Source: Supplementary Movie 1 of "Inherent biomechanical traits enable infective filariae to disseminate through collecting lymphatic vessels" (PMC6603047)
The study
The authors label live infective third-stage larvae (L3) of the rodent filarial nematode Litomosoides sigmodontis with fluorescent dye, inoculate them into mice, and image how they behave in the skin and in relation to lymphatic vessels.

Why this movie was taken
To follow labelled larvae at whole-body scale and check whether the labelling affects them. Larvae stained with the near-infrared dye VivoTag 680 XL were injected subcutaneously at the dorsolateral lumbar region of an anaesthetised mouse (Methods: 50 larvae in 200 µl; Results: 39 inoculated larvae counted). Single view, 2D near-infrared fluorescence from a Visen FMT 2500 imager. Colour appears to be a false-colour intensity scale, dark blue low to red high; a thin line outlines the body. The paper does not identify individual bright areas in these frames. Images were taken every 3-5 min, with later imaging at about 18-20 h mentioned; which time points each frame covers is unsure. No clock or scale bar.

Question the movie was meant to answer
How does the distribution of labelled larvae in the skin change over time after subcutaneous injection, if at all?

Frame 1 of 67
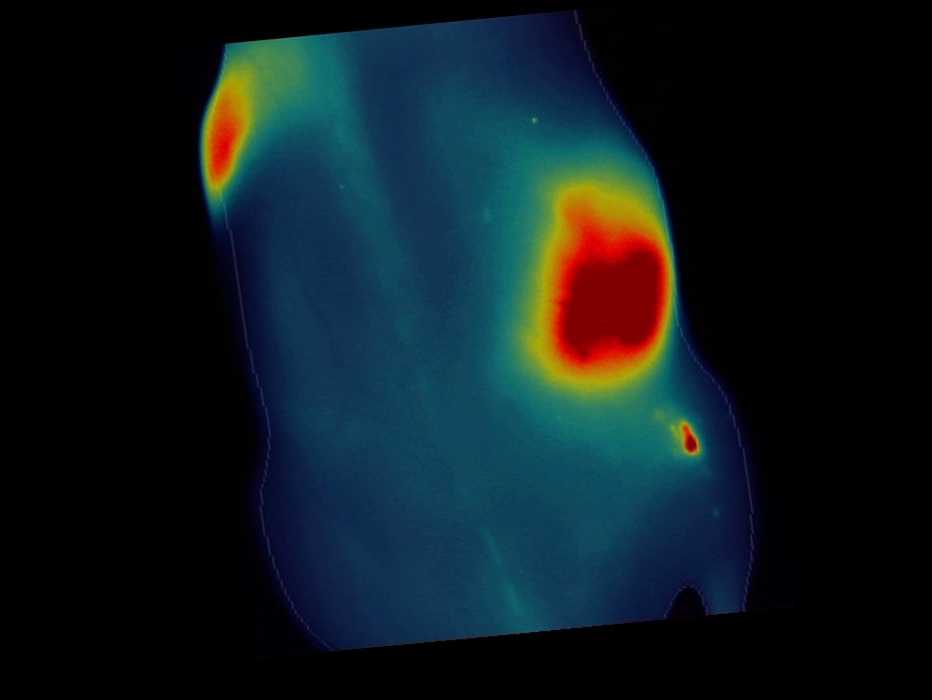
Infective L3 of Litomosoides sigmodontis are motile worms, roughly a millimetre long, that normally enter rodent skin through a mite bite. In other work they push through dermal and subcutaneous connective tissue, reach lymphatic vessels and, within days, arrive in the pleural cavity. Here a needle replaces the mite, placing larvae in loose tissue under the lumbar skin. VivoTag 680 XL, an amine-reactive dye, probably marks mainly proteins on the cuticle, so its signal can report where labelled larvae lie, though not whether each one is alive or moving. The experiment asks whether they stay clustered, spread through the skin or leave it.

At this first time point the signal is concentrated rather than evenly spread through the body. The broad, saturated flank patch could be larvae crowded in the injected fluid, whose 200 µl would raise a pocket of about this size, but gut contents also fluoresce in the near infrared. A compact, intense focus nearer the hindlimb, with fainter signal trailing from it, is another candidate for larvae or the injection site. The patch on the opposite flank and the isolated specks also remain unassigned. Tissue scatter blurs individual worms, and one frame cannot show migration; independent movement or splitting of these foci would help separate larvae from tissue background.

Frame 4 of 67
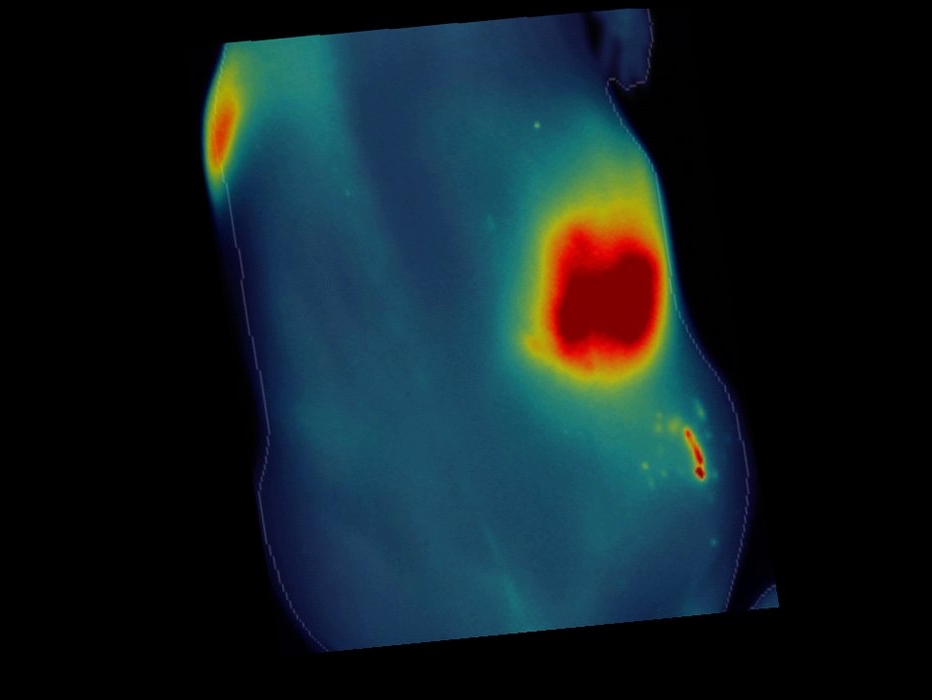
The larvae are probably starting to leave the injection site under their own power. The compact focus near the hindlimb has drawn out into a beaded streak, and separate points now surround it on both its midline and flank sides. The first of these appear early in the interval and then become more distinct and shift slightly. Spreading free dye should make a smooth halo, so discrete points fit single labelled L3, or small groups, pushing through loose subcutaneous tissue. The streak may be larvae still crowded along the needle track. Spread of the injected fluid could also carry some worms outward, and scattering in several directions gives no sign yet of a shared path such as a lymphatic vessel.

The large flank patch sheds no such points and only changes outline, so I now favour gut fluorescence there over the larval pocket suggested earlier. The opposite flank patch dims slightly, but the animal has also shifted posture.

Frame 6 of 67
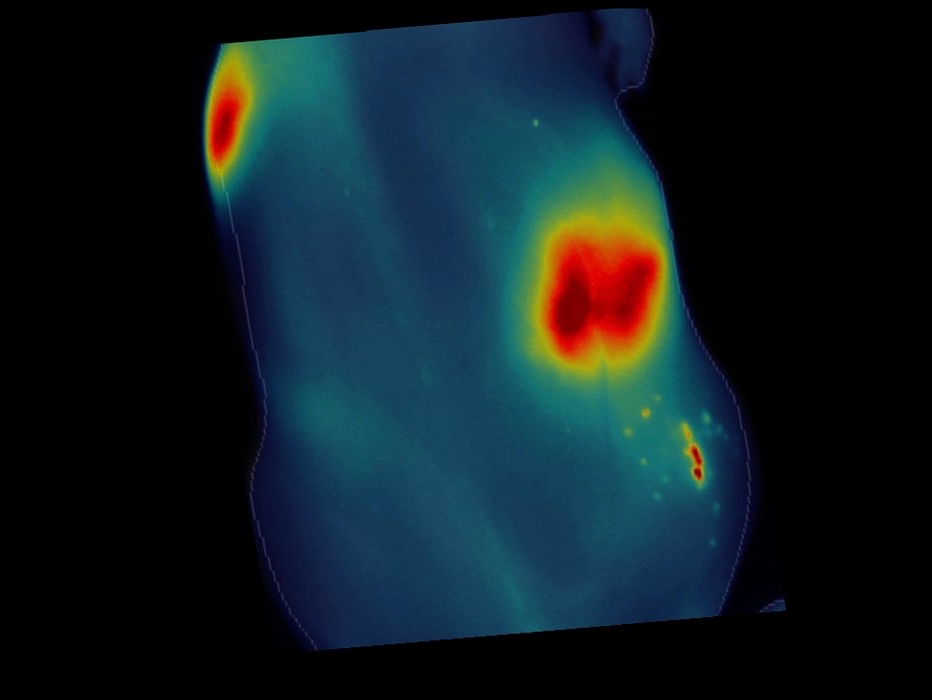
The larvae keep dispersing from the deposit, and active crawling now looks more likely than passive spread. Discrete points move farther toward the midline and head, while others appear on the flank side. The nearer-midline group changes from a diffuse patch to a curved signal, then to separate points, as expected if a bent L3 or a few touching larvae straighten or part. The headward end of the streak dims while its tailward beads stay intense, so larvae may be leaving that end first. Distant specks near the forelimb and hindquarters hardly move, so a shift of the whole body cannot explain the spread. Injected fluid tracking through loose tissue could still help.

The large flank patch dims and resolves into two broad lobes without shedding points, which fits intestinal loops shifting with peristalsis or posture better than worms. The opposite flank patch brightens again, so its earlier dimming was not a lasting loss.

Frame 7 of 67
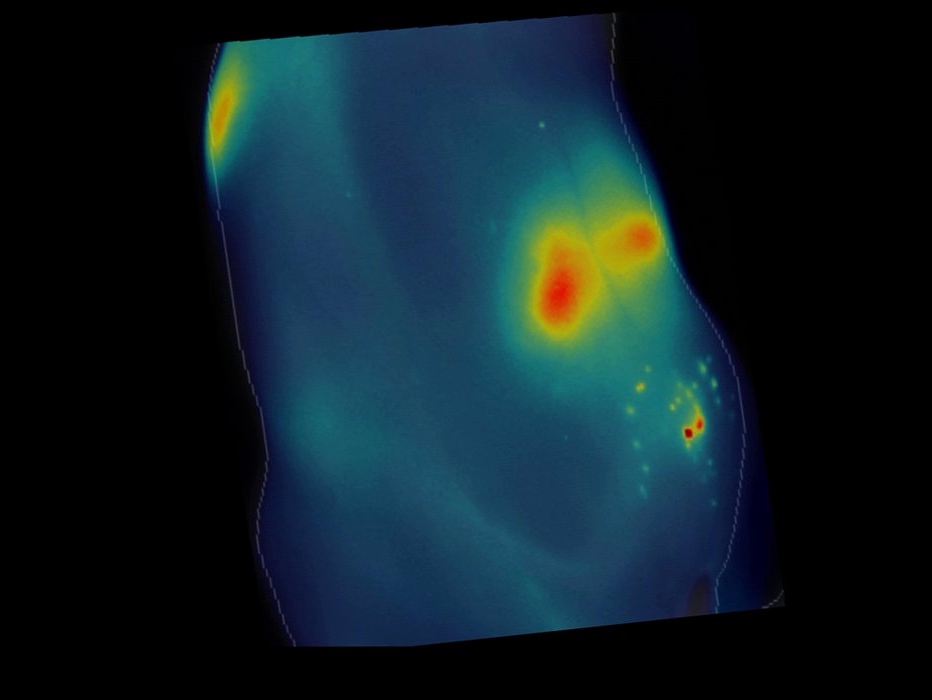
The deposit is breaking up further, with larvae probably peeling away from its headward end. There the streak has loosened into a curved chain with several separate points beside it, while two intense foci remain near its tailward end, probably tightly packed or tangled L3 that have not yet dispersed. Points on the flank side are also more numerous and distinct.

Not all displacement is crawling. The midline-side points move headward together and largely keep their arrangement, as if carried by loose skin when the mouse's posture changed; its body outline shifts too. This corrects my last note: nearly still distant specks do not exclude local skin movement, so the earlier travel toward the head is weaker evidence for migration. Changed spacing and new points around the streak are stronger evidence.

Both broad flank patches dim while the larval points stay bright, and the larger separates along a thin dark line, possibly a skin fold. That fits deeper gut signal altered by posture or peristalsis, with no larvae visibly leaving it.

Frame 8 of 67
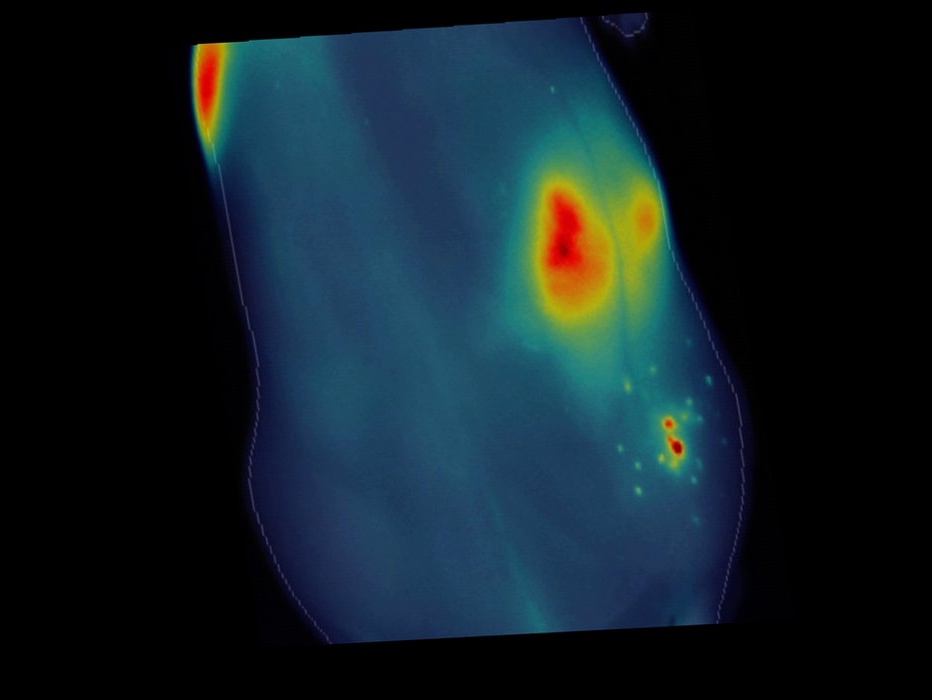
The larvae remain clustered around the deposit but are rearranging within it, while a large posture change, possibly the mouse being repositioned, accounts for much of the apparent movement. Its outline changes, and faint specks on the trunk shift headward with the gut patch, whereas the deposit shifts slightly toward the midline and tail. Since the skin did not move as one sheet, individual larvae cannot be tracked safely across this step.

Within the deposit, the two intense foci lie farther apart and at a new angle, and the curved headward chain has given way to fewer scattered points, with dimmer beads now on the tailward side. Tangled L3 loosening and crawling apart would do this, though twisting skin may contribute. This weakens my idea that larvae leave mainly from the headward end.

Both the main lobe of the flank patch and the opposite flank patch brighten again, still without shedding points, which fits deeper gut signal brought closer to the detector by the new posture.

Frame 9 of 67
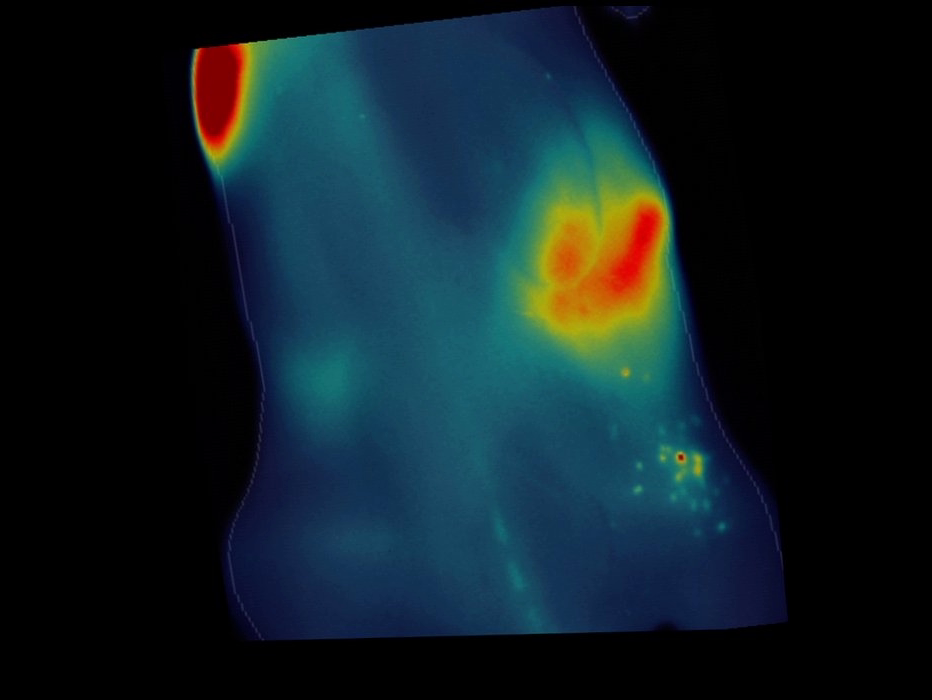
The packed larvae have come apart, though into a few spots of middling strength more than a crowd of new ones. One of the two intense foci is gone and the other has shrunk to a small point, with an elongated spot on its flank side and a loose field of weaker points around them, most numerous on the flank and tailward sides. The clumped signal falls by about half, as tangled L3 would produce by crawling apart. The scattered signal does not rise to match, however, and the number of separable points hardly changes, so some worms may have gone deeper, or the new posture may have spread the skin or changed how strongly they show. The larvae still stay mostly near the injection site. Two points lie farther headward of the cluster than before, but the mouse's outline has changed again, especially at the hip, so stretched skin could account for that gap.

The large flank patch has re-formed into a curved, tube-like band beside a rounded lobe, strengthening the case for bowel loops. The opposite flank patch now saturates, and a faint diffuse patch appears in the opposite lumbar region. Neither shows larva-like points, so shifting gut contents are likelier than arriving larvae. Such extensive rearrangement may mean a longer gap between images.

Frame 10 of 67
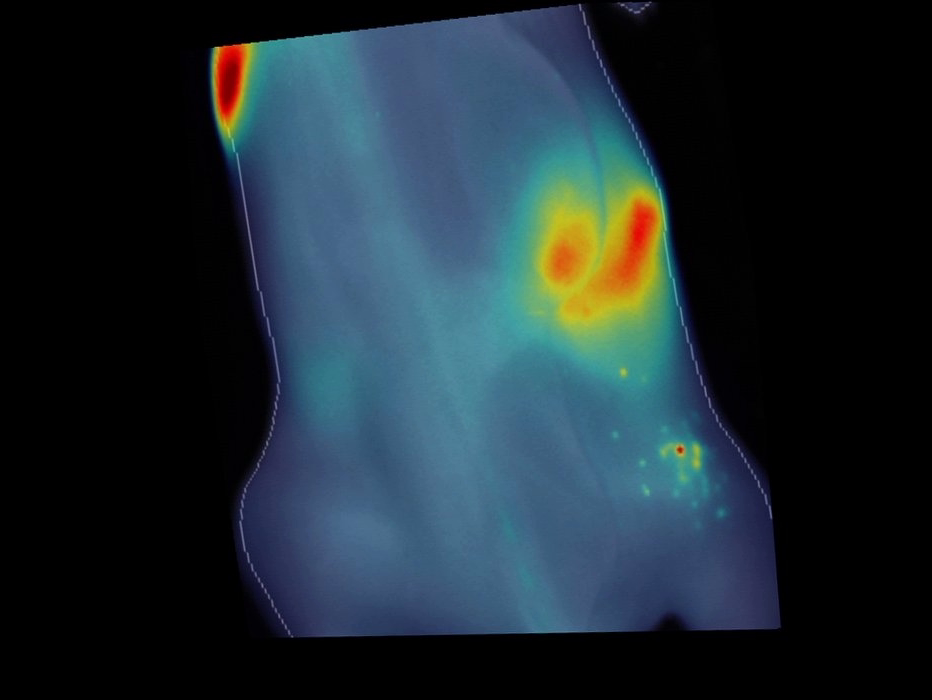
The larvae hold their new, loosened arrangement, with only small local changes. The strong focus and the points around it can mostly be matched between frames, and the headward pair stays close to its previous position. The tailward points shift headward more than the focus does, so the whole field shortens slightly. Such graded displacement, together with the narrowed body outline, suggests skin compressed by a posture change more than larvae crawling in concert.

Two changes are better candidates for larval movement. Separate points beside the focus merge into a short arc, as a bending L3 or touching larvae might produce, and a faint streak on the midline side becomes a distinct point, perhaps a worm curling or coming nearer the surface.

The gut-like lobes keep their shape, while the opposite flank patch shrinks as that body edge moves inward, consistent with a slight roll. The body-wide haze is probably a change in image overlay, not dye spreading from the larvae.

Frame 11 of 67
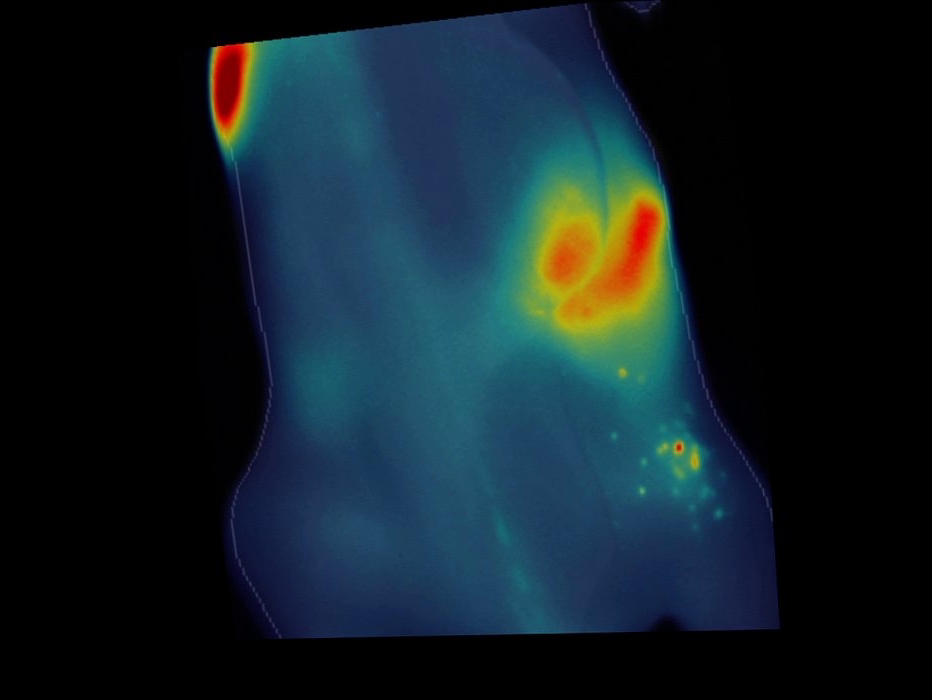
The larvae stay in their loosened cluster and mostly change shape or spacing in place, as L3 probing loose connective tissue without travelling far might do. The strongest focus, the headward pair and the outlying points on the midline and tailward sides all keep nearly the same positions, so there is no net migration over this step. Next to the focus, the short arc breaks back into small separate points, while two signals on its flank side draw together into one brighter, elongated spot. Opposite changes so close together are hard to explain by skin stretch alone and fit individual worms bending, touching or parting, though blur and small depth changes could mimic this.

The gut-like lobes keep their form. The opposite flank patch enlarges slightly as that body edge moves outward, suggesting a small roll back or relaxation of posture. The body-wide haze clears without loss of larval signal, supporting an overlay change rather than dye released from the worms.

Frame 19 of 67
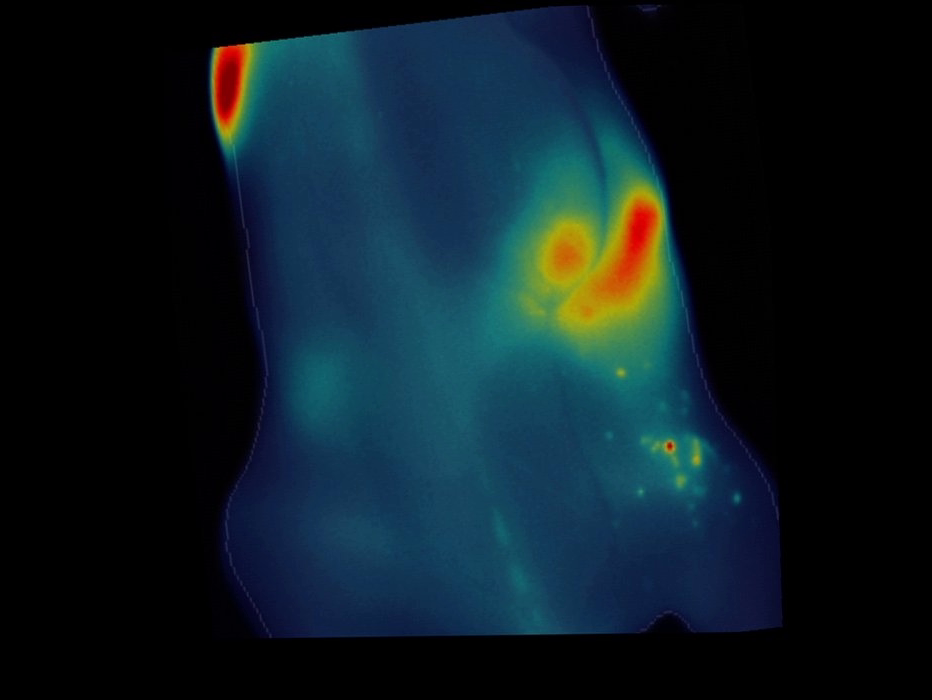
Individual larvae are now crawling independently, and this is the clearest evidence so far. One outlying point on the tailward, flank side moves outward and headward, roughly one and a half body lengths in all, fastest midway through the interval, then nearly stops. The strongest focus makes a round trip instead: it dims somewhat while moving headward and toward the midline, then turns back over the last two frames and brightens again, ending only slightly nearer the midline. The brighter headward point and a midline-side outlier shift the same way at that moment but only about a quarter and a half as far, so sliding skin explains part of the trip but not all of it. Within the cluster, spots merge into streaks and part again and another shifts tailward, as expected if L3 touch, straighten or separate. They probably probe loose connective tissue in different directions. Most stay near the deposit, with no shared route suggesting a lymphatic vessel.

The rounded gut-like lobe contracts and loses its headward extension, mostly late. The tubular band intensifies only briefly, as the focus reaches its farthest point and the diffuse patch in the opposite lumbar region dims, and then both recover. A slight roll or shifting bowel contents would explain this better than larvae, since no worm-like points leave the lobe.

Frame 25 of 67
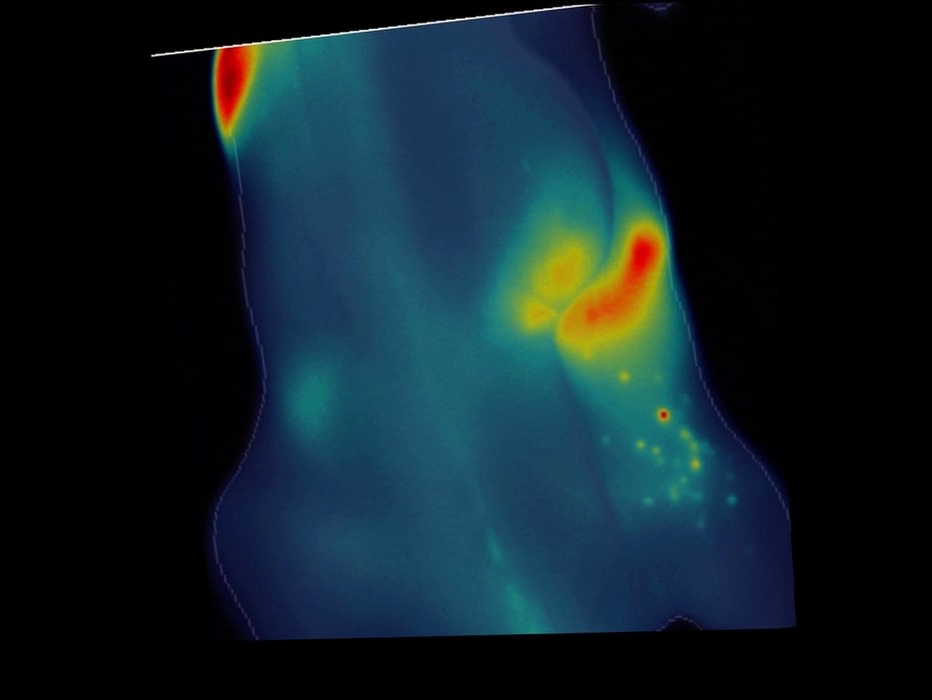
A bright larval signal now crawls out of the cluster, stronger evidence for active migration than the earlier outlier. The strongest focus stays put at first, travels headward partway through the interval, probably a couple of millimetres judging by body width, then stops. The brighter point ahead of it and the outliers on the midline and flank sides hardly move, so skin stretch cannot easily explain this. Because the focus stays compact, it is probably a coiled L3 or a few larvae close together. Such a burst and pause fits a worm pushing through loose connective tissue and then probing locally. Behind it, the streaks and clumps separate into more points, as straightening or parting larvae would produce, but most remain near the deposit.

The tubular band brightens briefly, then shifts tailward late with the fading rounded lobe, while a small lobe brightens beside them. The nearby larval points barely follow, supporting bowel moving beneath the skin.

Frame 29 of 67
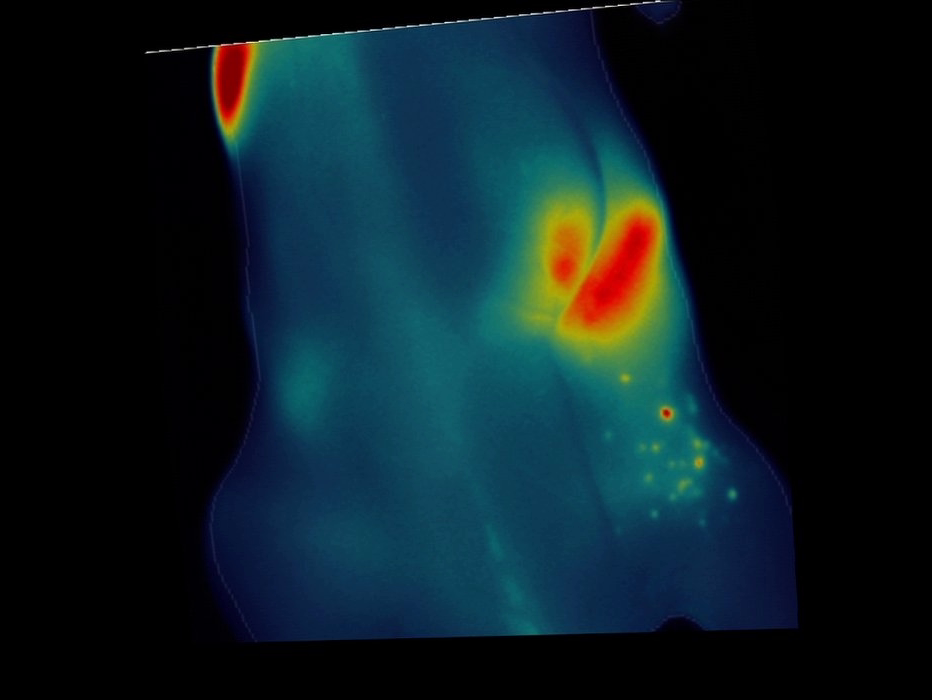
The lead larva is pausing after its headward burst. The strongest focus stays compact and moves no more than the nearly fixed point ahead of it, so the burst has not become sustained migration. Behind it, other larvae continue short local movements. The chain on the flank side loses its headward link, which fragments and merges with its neighbour, leaving two distinct points; new points become distinct in the middle of the cluster. A point on the tailward, midline side travels steadily tailward by close to a body length, mostly in the first three frames of the interval. With outliers on both sides almost stationary, L3 crawling, parting or changing depth probably explain this better than moving skin. The larvae still share no direction.

The larger change is in the presumed bowel. The curved band straightens, widens and brightens, mostly midway, while the small lobe beside it fades. The rounded lobe then brightens abruptly, reversing its earlier fading. Peristalsis moving fluorescent contents, or loops pressing nearer the skin, would do this. The adjacent larval point neither moves nor brightens much, so larvae are unlikely to be feeding these lobes.

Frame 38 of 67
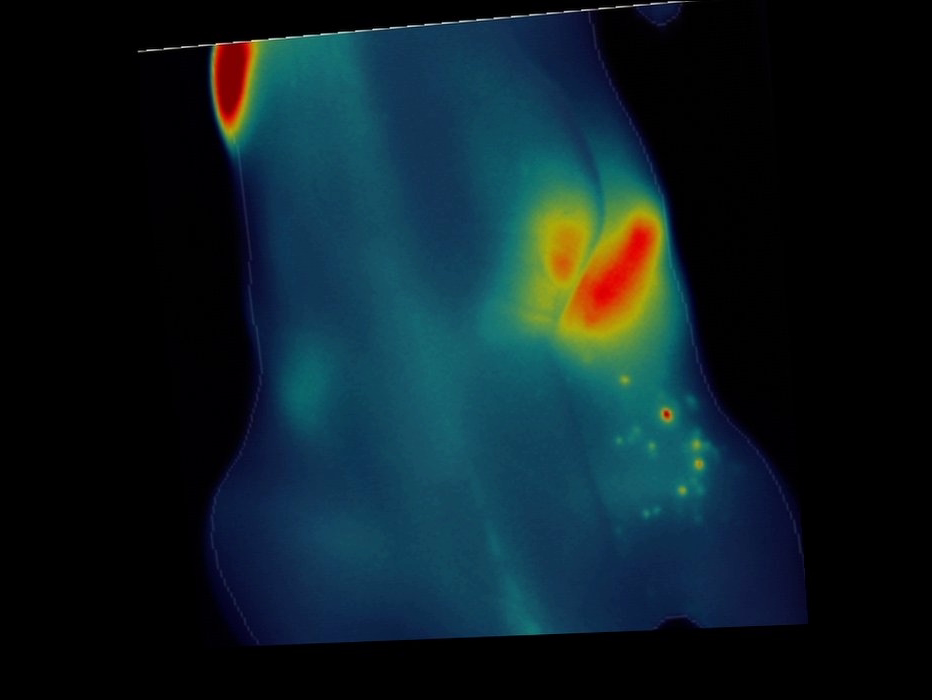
The larvae's local rearrangement now comes with loss of signal, so some worms have probably moved deeper, come together or turned to fluoresce less. Within the cluster, discrete points become fewer, and the flank outlier that crawled outward earlier holds its place for most of the interval, then disappears late with no bright point turning up nearby. The lead focus and the point ahead of it stay put and stay bright, so general dye loss is unlikely. Lymphatic entry would also remove a point, but no route is visible.

Others keep crawling in different directions. One of a neighbouring pair in the middle of the cluster moves toward the midline as the midline outlier edges toward it, and a lower point appears to travel tailward late, leaving two close points at the tailward edge. Such short, opposed moves fit L3 probing connective tissue.

The presumed bowel fades gradually without changing shape, suggesting contents shifting or dropping deeper more than a sudden contraction.

